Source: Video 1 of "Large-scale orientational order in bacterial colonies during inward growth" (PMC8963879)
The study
The authors seed nonmotile Escherichia coli or Bacillus subtilis sparsely on flat agarose, let separate colonies grow and merge, and film places where crowded bacteria surround an empty area. They compare these places with ordinary outward-expanding colonies, using imaging, simulations and theory.

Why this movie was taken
It is part of the basic description of colonies growing into an enclosed area. According to the caption the cells are E. coli strain BAK 55 (DH5alpha carrying the pDawn-sfGFP plasmid), with no other treatment described. It is a single-panel, single-channel fluorescence time-lapse shown in grey: bright is GFP in the bacteria, and the dark central area is surface not covered by bacteria. The stated duration is 120 min. No clock or scale bar is visible in the frames supplied. The caption gives the area as 125 × 125 µm, but the frame is not square, so the exact scale is unsure. The frame interval is also unsure: the methods give 5–10 min, but the file has more distinct frames than that allows.

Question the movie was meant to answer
How are the rod-shaped bacteria around an enclosed empty area oriented, and does their orientation or the area change as the colonies grow?

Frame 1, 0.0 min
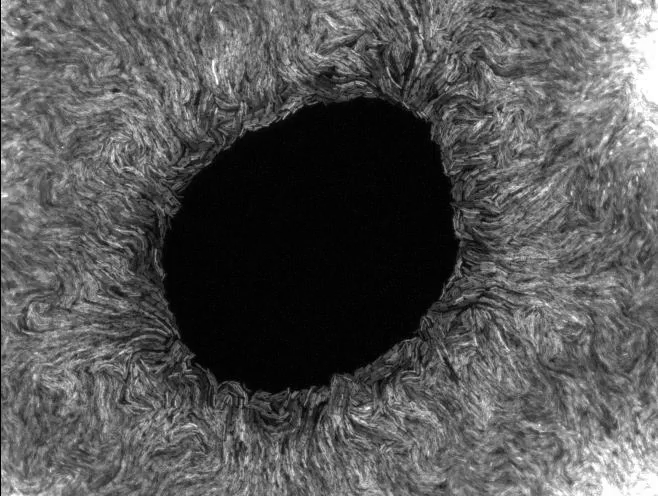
Nonmotile E. coli, descended from scattered founders whose colonies have merged, now completely enclose a patch of bare agarose. Each rod elongates along its own axis and divides, and because these cells do not swim, they move mainly by being pushed by growing neighbours. Packed rods tend to align side by side, so the crowd behaves like a nematic whose own growth generates stress and flow. In ordinary colonies expanding outward, edge cells often lie along the boundary. Here the front curves the other way, and cells advancing into the gap must converge on a shrinking perimeter. The movie tests whether that inward geometry changes how they align.

At the start the gap is a smooth, slightly elongated oval with no cells inside, and sfGFP outlines individual rods around it. Many rods right at the rim lie along the edge, clearest in the thin band at the upper left, while just behind them, especially on the right, lower left and bottom, rods already point toward the gap. Farther out, order breaks into swirls and small differently oriented domains. The much brighter far corners are probably thicker, with stacked cells, whereas the dimmer, well-resolved rim is probably a monolayer. One frame cannot show whether the radial pattern came from inward flow.

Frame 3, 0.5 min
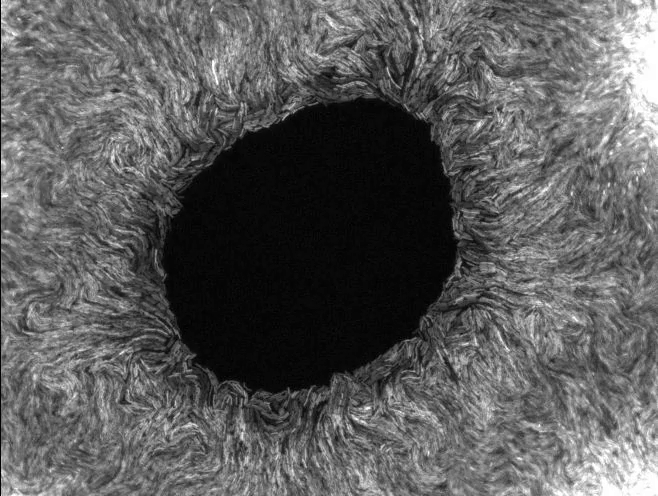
The bacteria have barely moved, as expected for a crowd driven by growth rather than swimming. If these E. coli double in roughly half an hour to an hour, each rod would lengthen by only about one percent in half a minute, too little to see in a single cell. The same rods can be recognised at the rim and in the swirls behind it, with their orientations kept, and no cell has entered the gap.

Parts of the rim, such as the upper left, may sit very slightly farther inward, but the shift is at the limit of what can be trusted. Growth summed over many rows of cells could move the front before any one rod visibly elongates. The slight overall brightening is too uniform and fast to read as new sfGFP.

The mix of edge-parallel and inward-pointing rods is therefore stable on this timescale, and any reorientation must be slower.

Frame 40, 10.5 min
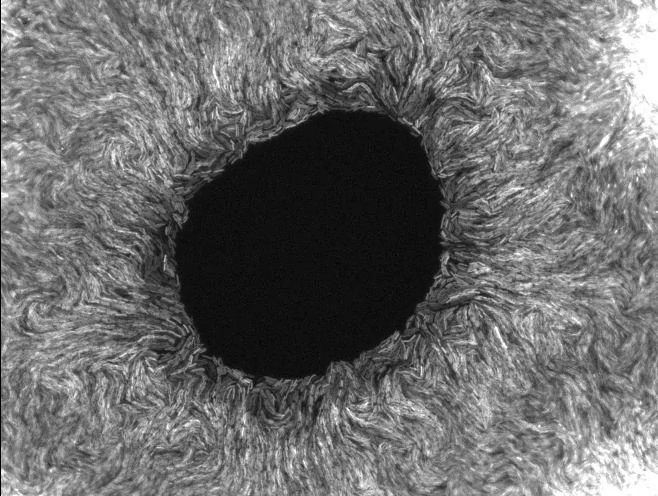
The surrounding bacteria are now clearly closing the gap. The front has advanced inward on every side at a fairly steady pace, by roughly one cell length. The opening has lost close to a tenth of its width and about a sixth of its area, yet keeps its smooth oval shape. No cells have broken away into it, so this looks like a coherent push, probably driven by elongation and division across many rows behind the rim.

The converging geometry is also straining edge-parallel cells: their perimeter shortens while they lengthen. Rods still line much of the upper-left rim, but just behind the top edge a bundle has bent into a sharper arch, and the nearby band looks more kinked. This probably reflects buckling under compression along the rim, which could turn rods toward the gap. Inward-pointing rods on the right, lower left and bottom persist, while the outer swirls remain recognisable, so reorientation so far is local rather than a wholesale switch.

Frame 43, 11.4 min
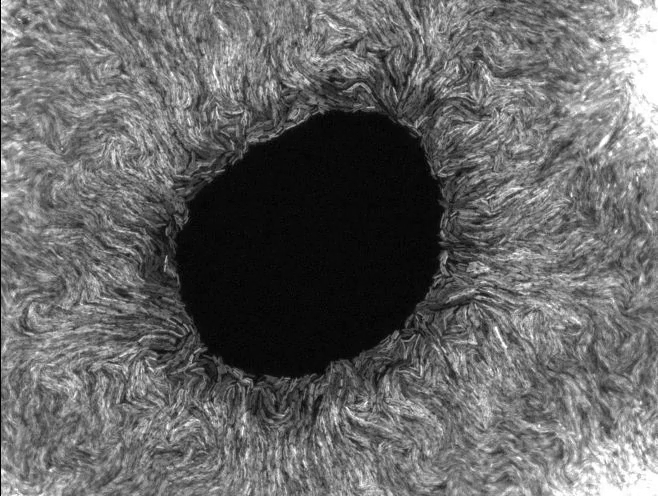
The bacteria are still closing the gap, but over less than a minute the advance is barely measurable. The lower and right rims may sit a fraction of a cell width farther inward, which is about what the earlier pace predicts, so nothing suggests that growth has sped up or stalled. The same rods can be matched at the rim: the small clump projecting at the bottom, the V-shaped kinks at the lower right and the long bundle reaching the rim above them all keep their orientations. The arch near the top edge also persists, so these bends are lasting features of the packing that probably relax only over many minutes of growth.

A small cluster of rods a few cell lengths behind the right rim stands out slightly more brightly. Crowded cells there could be starting to tilt or be squeezed above their neighbours, but a change this small could also be focus.

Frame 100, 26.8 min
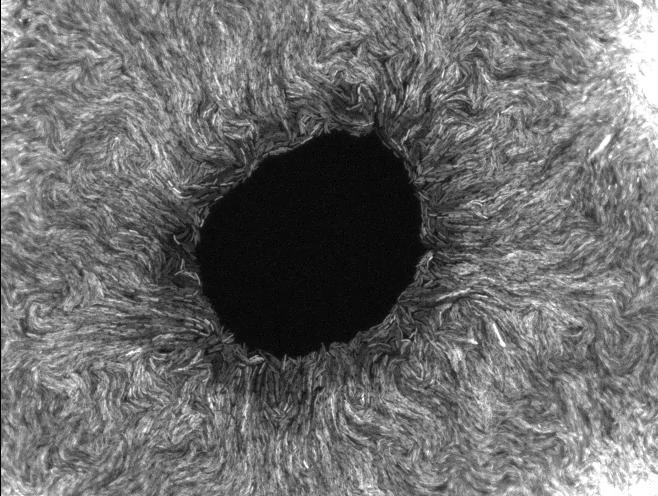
The E. coli keep closing the gap at nearly their earlier pace: it has lost about 16% of its width and nearly 30% of its area in 15 minutes. Cells at the rim now share a perimeter about 16% shorter while still growing, so the crowd is squeezed along the edge and stretched toward the centre. Such a flow should rotate rods toward the gap.

Several bends respond that way. Behind the bottom rim, a nested U-shaped fold has narrowed into a V, its arms swinging toward the inward direction, and rods there form a more parallel band with tips poking into the gap. The arch behind the top edge has been pinched into a narrow hairpin, probably by the same compression along the rim, so its two sides now point roughly at the gap, and a sharp corner has formed beside it. Inward streams remain prominent on the right and lower left.

Reorientation is still incomplete: it has advanced in the rows behind the rim, but the outermost cells, above all along the top and upper left, still lie along the boundary, perhaps because the free edge favours that alignment. Swirls persist farther out.

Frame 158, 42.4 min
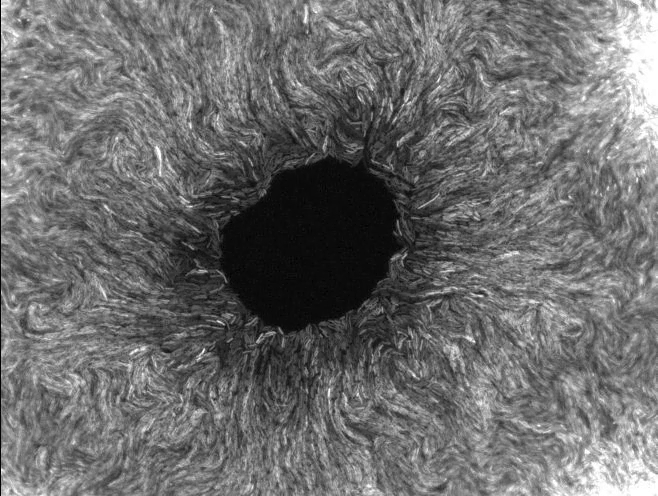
The E. coli have drawn the gap in by nearly another quarter of its width and about 40% of its area. The front now advances about a fifth faster than in the previous interval, but the area covered per minute is unchanged, so the cells need not be growing faster: the same supply is being delivered to a shorter rim. Each step removes a larger share of the shrinking perimeter, so compression along the rim should intensify. The hairpin fold behind the top edge has moved inward with the front, which fits a push from growth in many rows behind it.

The edge-lining layer is now failing in places. Its upper-left stretch has folded, gradually, into a shoulder projecting into the gap, with rods behind it pointing inward. The top-right corner has deepened into a narrow crease running back between two groups of rods, probably a fold where converging cells are pinched together. Broad inward-pointing streams now flank the left, right and bottom.

Alignment remains incomplete: the upper-right rim keeps an edge-parallel strand, apparently carried inward intact, and swirls persist farther out.

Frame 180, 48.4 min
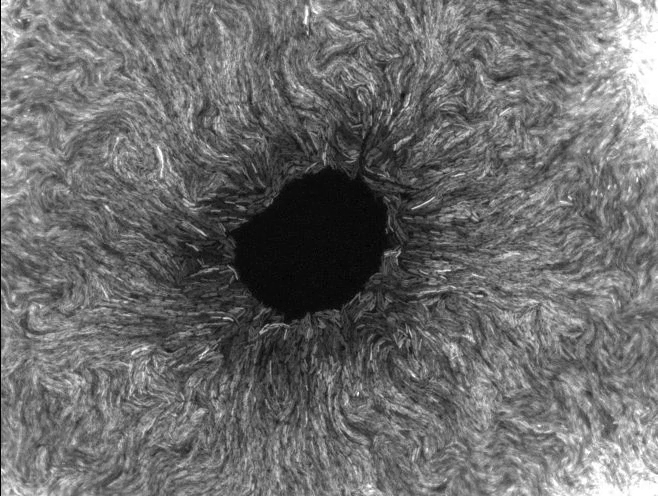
The E. coli are closing the gap somewhat faster: it has lost about 14% of its width and a quarter of its area in six minutes. The individual bacteria need not be growing faster, because a similar supply of new cell area from the surroundings moves a shorter rim farther per minute.

Rim cells move in fastest, a bright inward-pointing rod a few cell lengths behind the right rim advances about half as far, and a bright rod well outside the upper left barely shifts. This gradient supports the inferred stretching toward the gap, which should help hold the left, right and bottom streams radial.

The upper-right strand, earlier carried in intact, is crumpling into a zigzag as it rounds the right rim, probably by buckling. The rim has also sharpened into a corner below the upper-left shoulder, perhaps because neighbouring groups advance unevenly. The crease persists, and some rim rods still lie along the edge, so alignment remains incomplete.

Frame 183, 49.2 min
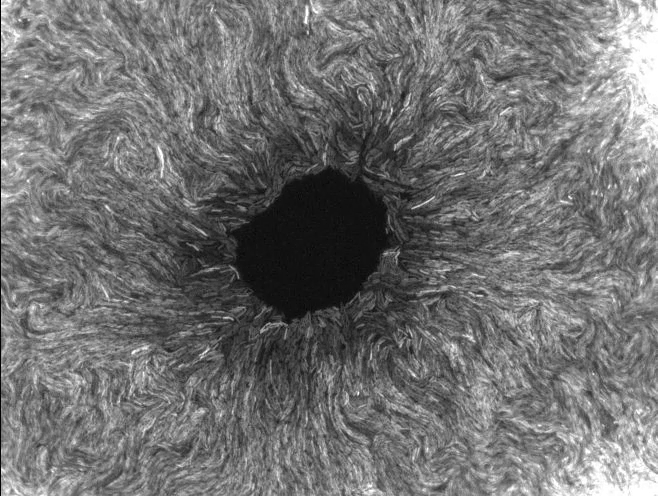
The E. coli keep feeding the gap, but 0.8 minutes gives only a slight inward shift, about what the recent pace predicts, so closure has neither stalled nor jumped. The bright curved rod on the left rim and the bright bent rods just behind the bottom rim both edge inward by a fraction of a cell width, while the long bright rod well outside the upper left hardly moves. That fits the gradient in which cells nearest the gap travel fastest.

A small clump on the lower-left rim has perhaps advanced a little more than its neighbours, making the recess beside it look sharper, though the difference is close to the limit of measurement.

These rods are carried inward without visibly turning: the curved one still lies along the edge, and the radial streams, left corner and upper-right crease persist. Rotation therefore probably needs several minutes of accumulated convergence.

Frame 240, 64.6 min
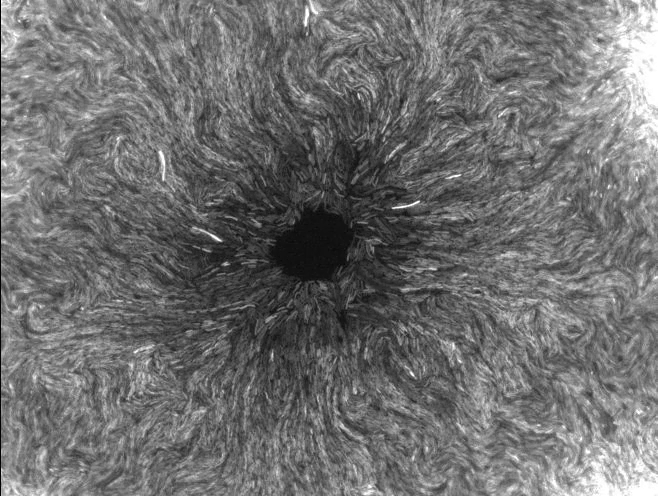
The E. coli have closed most of what was left: the gap has lost nearly half its width and about three quarters of its area. Its radius shrinks ever faster, yet the area covered per minute falls by about a fifth during this interval and is now roughly a third below its early value. The rim is therefore speeding up only because it is short; the supply of new cell area reaching it is weakening, perhaps as growth slows or more growth goes into thickness than into spreading.

The bright rod behind the right rim has travelled inward while still pointing roughly at the gap, whereas the one farther out at the upper left hardly moved. That gradient stretches the crowd toward the centre, and radial order now surrounds most of the gap, with rods fanning in from the left, bottom and upper right. At the very rim, some rods along the top, upper left and lower right still lie along the edge.

The crumpled right-rim strand briefly lagged, leaving a notch that then filled. Its jumbled rods remain, as does the upper-right crease, and a second dark seam has appeared at the lower right, probably where converging groups meet. Outer swirls persist, where convergence is weaker.

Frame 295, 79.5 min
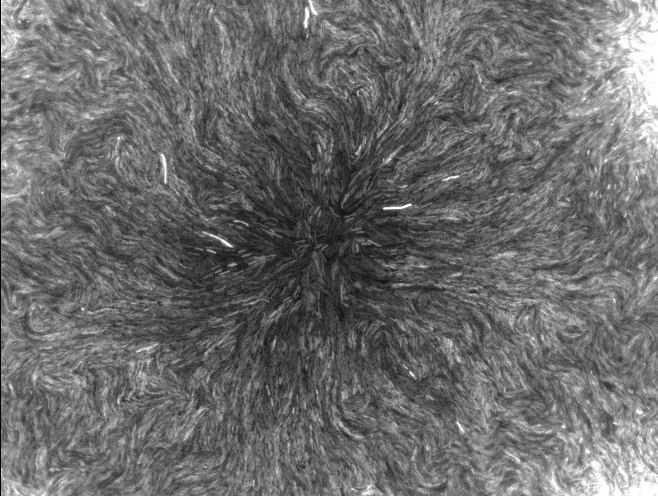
The E. coli have sealed the gap: it shrank to a small, ragged opening by about 72 minutes, and by about 74 minutes rods from opposite sides met, with no bare agarose left. The rim shows no final jump.

Contact brakes the crowd from the inside out. Within about five minutes the inward speed some three cell lengths from the meeting point falls roughly sixfold, and at five cell lengths by about 40%, while cells eight lengths out hardly slow. The bright rods on the left and right, well outside the meeting point, still creep inward. Cells that were being stretched toward an open gap are therefore now piling against a nearly stationary centre. The incoming cell area must be absorbed by tighter packing, or by rods tilting or being squeezed into a second layer; the centre has not clearly brightened, so stacking is still a guess.

Radial order outlasts the hole, leaving a rough aster, like a +1 nematic defect. It is not a perfect one: the right bright rod has swung several degrees away from the centre and points nearer to the knot where the upper-right crease ends. The core is disordered, with short, variously angled rods at the meeting point. Outer swirls remain.

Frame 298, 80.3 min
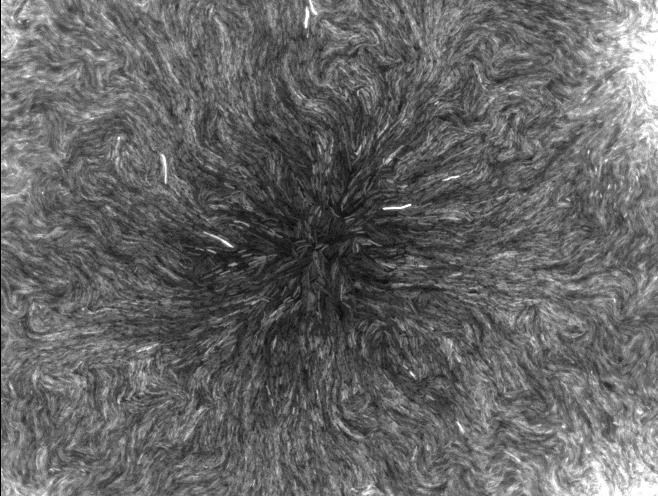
The E. coli barely rearranged in these 0.8 minutes. The bright rods on either side of the closed gap shifted by no more than about a fraction of a cell width and did not turn, and the long rod farther out at the upper left stayed put. This fits slow creep driven by growth, and the interval is too short to show whether the inward flow is fading now that no free surface remains.

The aster also holds. Radial streams still meet at the same jumbled core, and the knot and outer swirls keep their shape, so closure did not trigger a rapid relaxation of the pattern. Crowded neighbours probably block individual rods from rotating freely.

Far to the right, a patch of short bright spots, already present before, looks slightly crisper. These may be rods tilted partly upright in a thicker region, but a small focus change could explain the difference. The core shows no new brightening that would indicate stacking.

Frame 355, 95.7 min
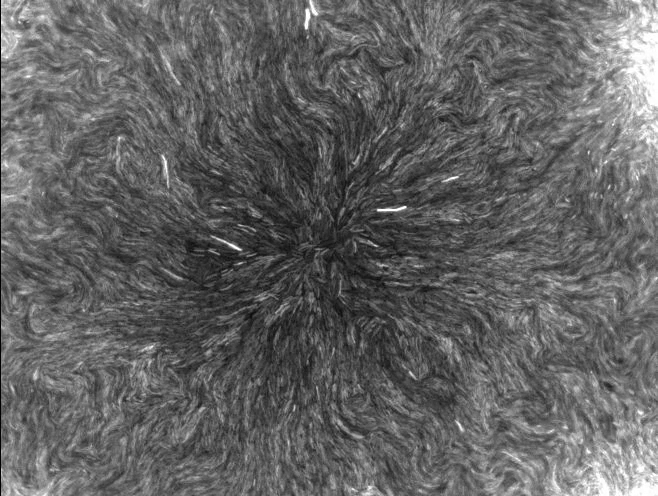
The E. coli are still flowing inward about 20 minutes after closure, so the centre must be taking up new cell area. The bright rods on the left and right creep toward it, with their inner ends ending about a tenth closer together. Flow is similar from all sides, and the cells carried in would cover a further 15-20% of the central patch while those already there probably keep growing. Near the meeting point the inflow even picks up again between about 88 and 95 minutes, as if the jammed centre had begun to yield.

The same central patch now grows gradually brighter while its surroundings dim slightly. There is no discrete bright stack, but the spread-out gain fits rods packing more tightly, tilting or starting to overlap. More sfGFP per cell, as slower growth dilutes it less, could also contribute.

The convergence maintains the aster. Streams from all sides remain, though the two marker rods lie some 20-30° off the direction of the core. The knot at the upper-right crease looks narrower and more drawn into the streams. The core is still jumbled.

Small darker patches have become clearer behind the left rod and at the lower right, perhaps rods leaving the focal plane, but dimmer sfGFP could look alike. Outer swirls persist.

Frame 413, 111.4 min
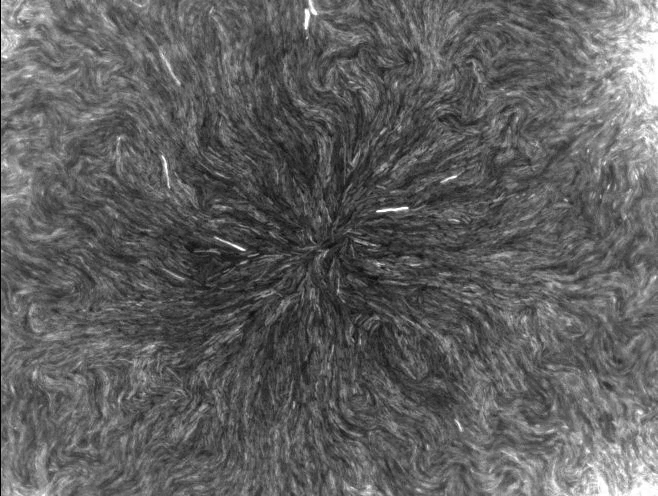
The E. coli are still converging, but the inward flow is now clearly weaker, less than half its earlier speed, and it has slowed on every side. The inner ends of the two bright marker rods close by only about 3%, compared with about a tenth over the previous interval. The left rod keeps creeping inward. The right one almost stalls although the crowd around it still moves, straightening and appearing slightly longer, so it is a poor guide to its neighbours. Pressure has probably built up now that there is no bare surface to fill; slower growth could also weaken the flow.

The central patch has brightened further, nearly catching up with its surroundings, which keep dimming. The gain is broad and levels off late in the interval, as the inflow weakens. That fits incoming cells being taken up by denser packing, tilting or overlap, although sfGFP building up in slowly growing cells would look similar.

The radial pattern outlasts the slowdown. Rods now reach closer to the centre in ordered streams, and the jumbled core has tightened into a small diagonal junction between them. Neighbours probably steer the trapped rods into line as they are squeezed together, but true radial order cannot hold at the meeting point itself. A curved group of short rods below and to the right of it, and the swirls farther out, persist, so order remains local.

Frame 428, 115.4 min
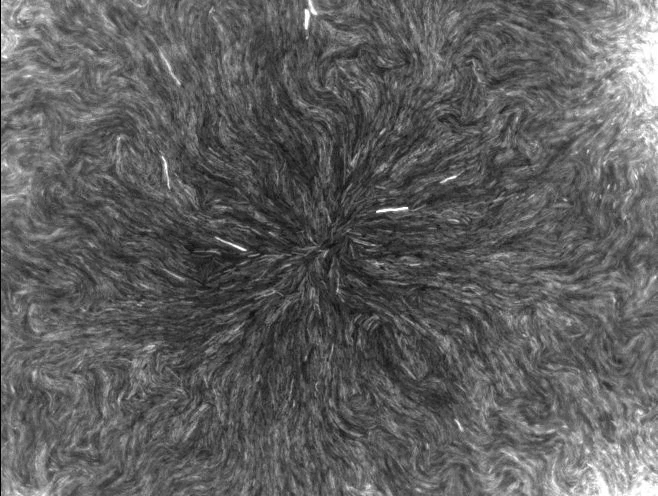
The E. coli have almost stopped rearranging. Over these four minutes the left marker rod creeps inward by at most a fraction of a cell width, while the right one holds its position, angle and, as far as can be measured, its length. At the recent weakened pace only a slight shift was expected, so the frames fit continued slow convergence but cannot show whether it has stopped.

If these cells still doubled in roughly half an hour to an hour, each would lengthen by about 5–10% in this time. The right rod's lack of visible elongation hints at slower growth under crowding or nutrient limitation, although one unusually bright cell may not represent its neighbours.

The aster remains locked in place without inflow strong enough to see. Radial streams still meet at the diagonal junction, while the curved group below it and the outer swirls persist, probably because packed neighbours block rotation. The central patch, having brightened over the preceding half hour, gains almost nothing more here, so whether cells have stacked there remains unproven.

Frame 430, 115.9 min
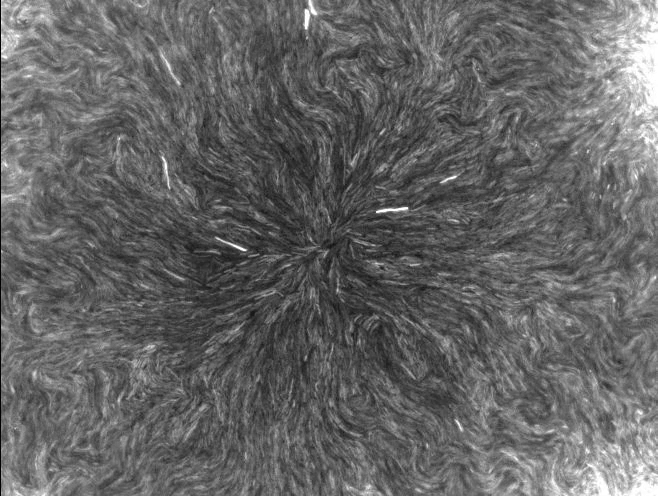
The E. coli hold the same arrangement over this half minute. Both marker rods keep their position, angle and length, the radial streams still meet at the diagonal junction, and the curved group below it and the outer swirls are unchanged. Even cells doubling in half an hour would lengthen by only about 1% in this time, so this stillness cannot show whether growth or inflow has stopped. It does show that the packed aster is not undergoing any fast relaxation, consistent with neighbours blocking rotation.

On the right, the short bright spots that may be partly upright rods stay in place, with no new ones clearly appearing, so there is no sign of a sudden burst of tilting or stacking. The slight brightening is the same step everywhere, in the thin centre and the thicker right side alike, so it reflects image display or background rather than new sfGFP.

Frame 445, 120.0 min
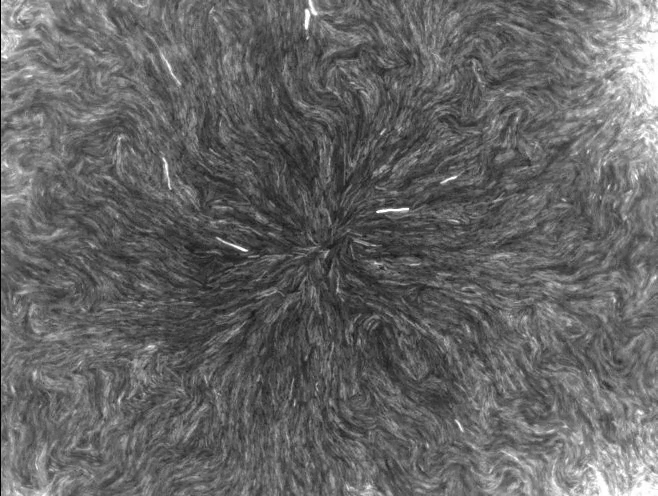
The E. coli are still creeping toward the centre, but only just. Over four minutes the left marker rod slides inward by a fraction of a cell width without turning, while the right one again holds its position, angle and length. Averaged over the surrounding crowd, the remaining inflow is weak and similar on all sides, so the stalled rod probably reflects its own local packing rather than a one-sided push.

The aster stays locked: radial streams still meet at the diagonal junction, and the curved group below it and the outer swirls persist. Small dark gaps are slightly clearer just right of the core and in the swirls at the upper right, perhaps rods leaving the focal plane, though focus could explain them. The central patch ends much closer in brightness to its surroundings than it was just after closure. The extra cells may therefore have gone into denser packing, tilt or overlap there, but a single fluorescence plane cannot separate these from changed sfGFP content.

Over the whole movie, rods that partly lined the gap's edge became mostly radial as it closed, and stayed so for about 45 minutes afterward. This fits convergent, growth-driven flow rotating them inward, with crowding then preserving the pattern.

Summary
These nonmotile E. coli move mainly because they elongate, divide and push packed neighbours. At 0 min, merged colonies enclosed an oval of bare agarose. The outermost rods tended to lie along its edge, while rods a few rows behind were already biased toward the gap. By 26.8 min the gap had lost about 40% of its area, and by 64.6 min over 90%. As the perimeter shortened, edge-lining strands folded and crumpled, probably by buckling under compression, and bends behind the rim narrowed into hairpins and Vs whose sides point inward. Cells nearer the gap moved in faster than those farther out, a gradient that stretches the crowd toward the centre and should rotate rods inward. Inward-pointing streams surrounded most of the gap by 64.6 min, and opposing cells met by about 74 min. Contact slowed the cells next to the meeting point roughly sixfold within about five minutes, while cells farther out kept coming. This inflow weakened by 111.4 min and was barely measurable by 120 min, and meanwhile the central patch slowly brightened. The radial aster persisted, its jumbled core tightening into a small junction, probably because crowded neighbours blocked rotation. Swirls remained farther out.

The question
The rods around the gap became mostly radial, pointing toward its centre, while the gap shrank and closed. On a scale where +1 is fully radial, -1 fully edge-parallel and 0 unbiased, the outermost cells averaged about -0.3 at 0 and 26.8 min and reached about +0.2 by 64.6 min. Rods a few cell lengths behind rose from about 0.4 to 0.7, and the aster around the former gap held above 0.8 to 120 min. The last edge-parallel rods, at the top, upper left and lower right, were still present at 64.6 min. The movie answers both parts clearly, but the cause only partly. Rotation by converging flow fits, since the flow is inward and fastest near the rim, but radial order was partly present at the start, and there is no outward-expanding colony for comparison.

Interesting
1. Rim cells sped up while the supply of new cell area fell: the gap lost about 1.6% of its starting area per minute early, 1.5% until about 45 min and only about 1% by 60–65 min. Around 20 min, cells about seven cell lengths behind the rim moved at only about an eighth of its speed, so roughly four fifths of the swept area came from spreading within that belt. This could mean that only a near-rim belt pushes in the plane, as in outward E. coli colonies, where a peripheral monolayer drives spreading and upright interior cells do not [PMC12106844]. Sure of the rates, moderately sure of the belt. Map growth and layer number together, and inhibit growth locally at different distances.

2. Several unusually bright, long rods lengthened by at most about 15% and did not visibly divide between 64.6 and 120 min. They may be growth-arrested cells retaining sfGFP, or light-stressed cells. Sure of the lack of division; the cause is a guess. Track them with a viability stain, vary the light dose, and move them to fresh medium.

3. After closure the central patch, dimmer than its surroundings, brightened gradually until about 110 min while the surroundings dimmed, although no discrete stack appeared. Cells may pack more tightly, tilt or overlap, or slower growth may dilute sfGFP less. Sure of the inflow and the brightening, unsure of the explanation. Confocal stacks with a constitutive membrane marker would measure layers, tilt and packing.

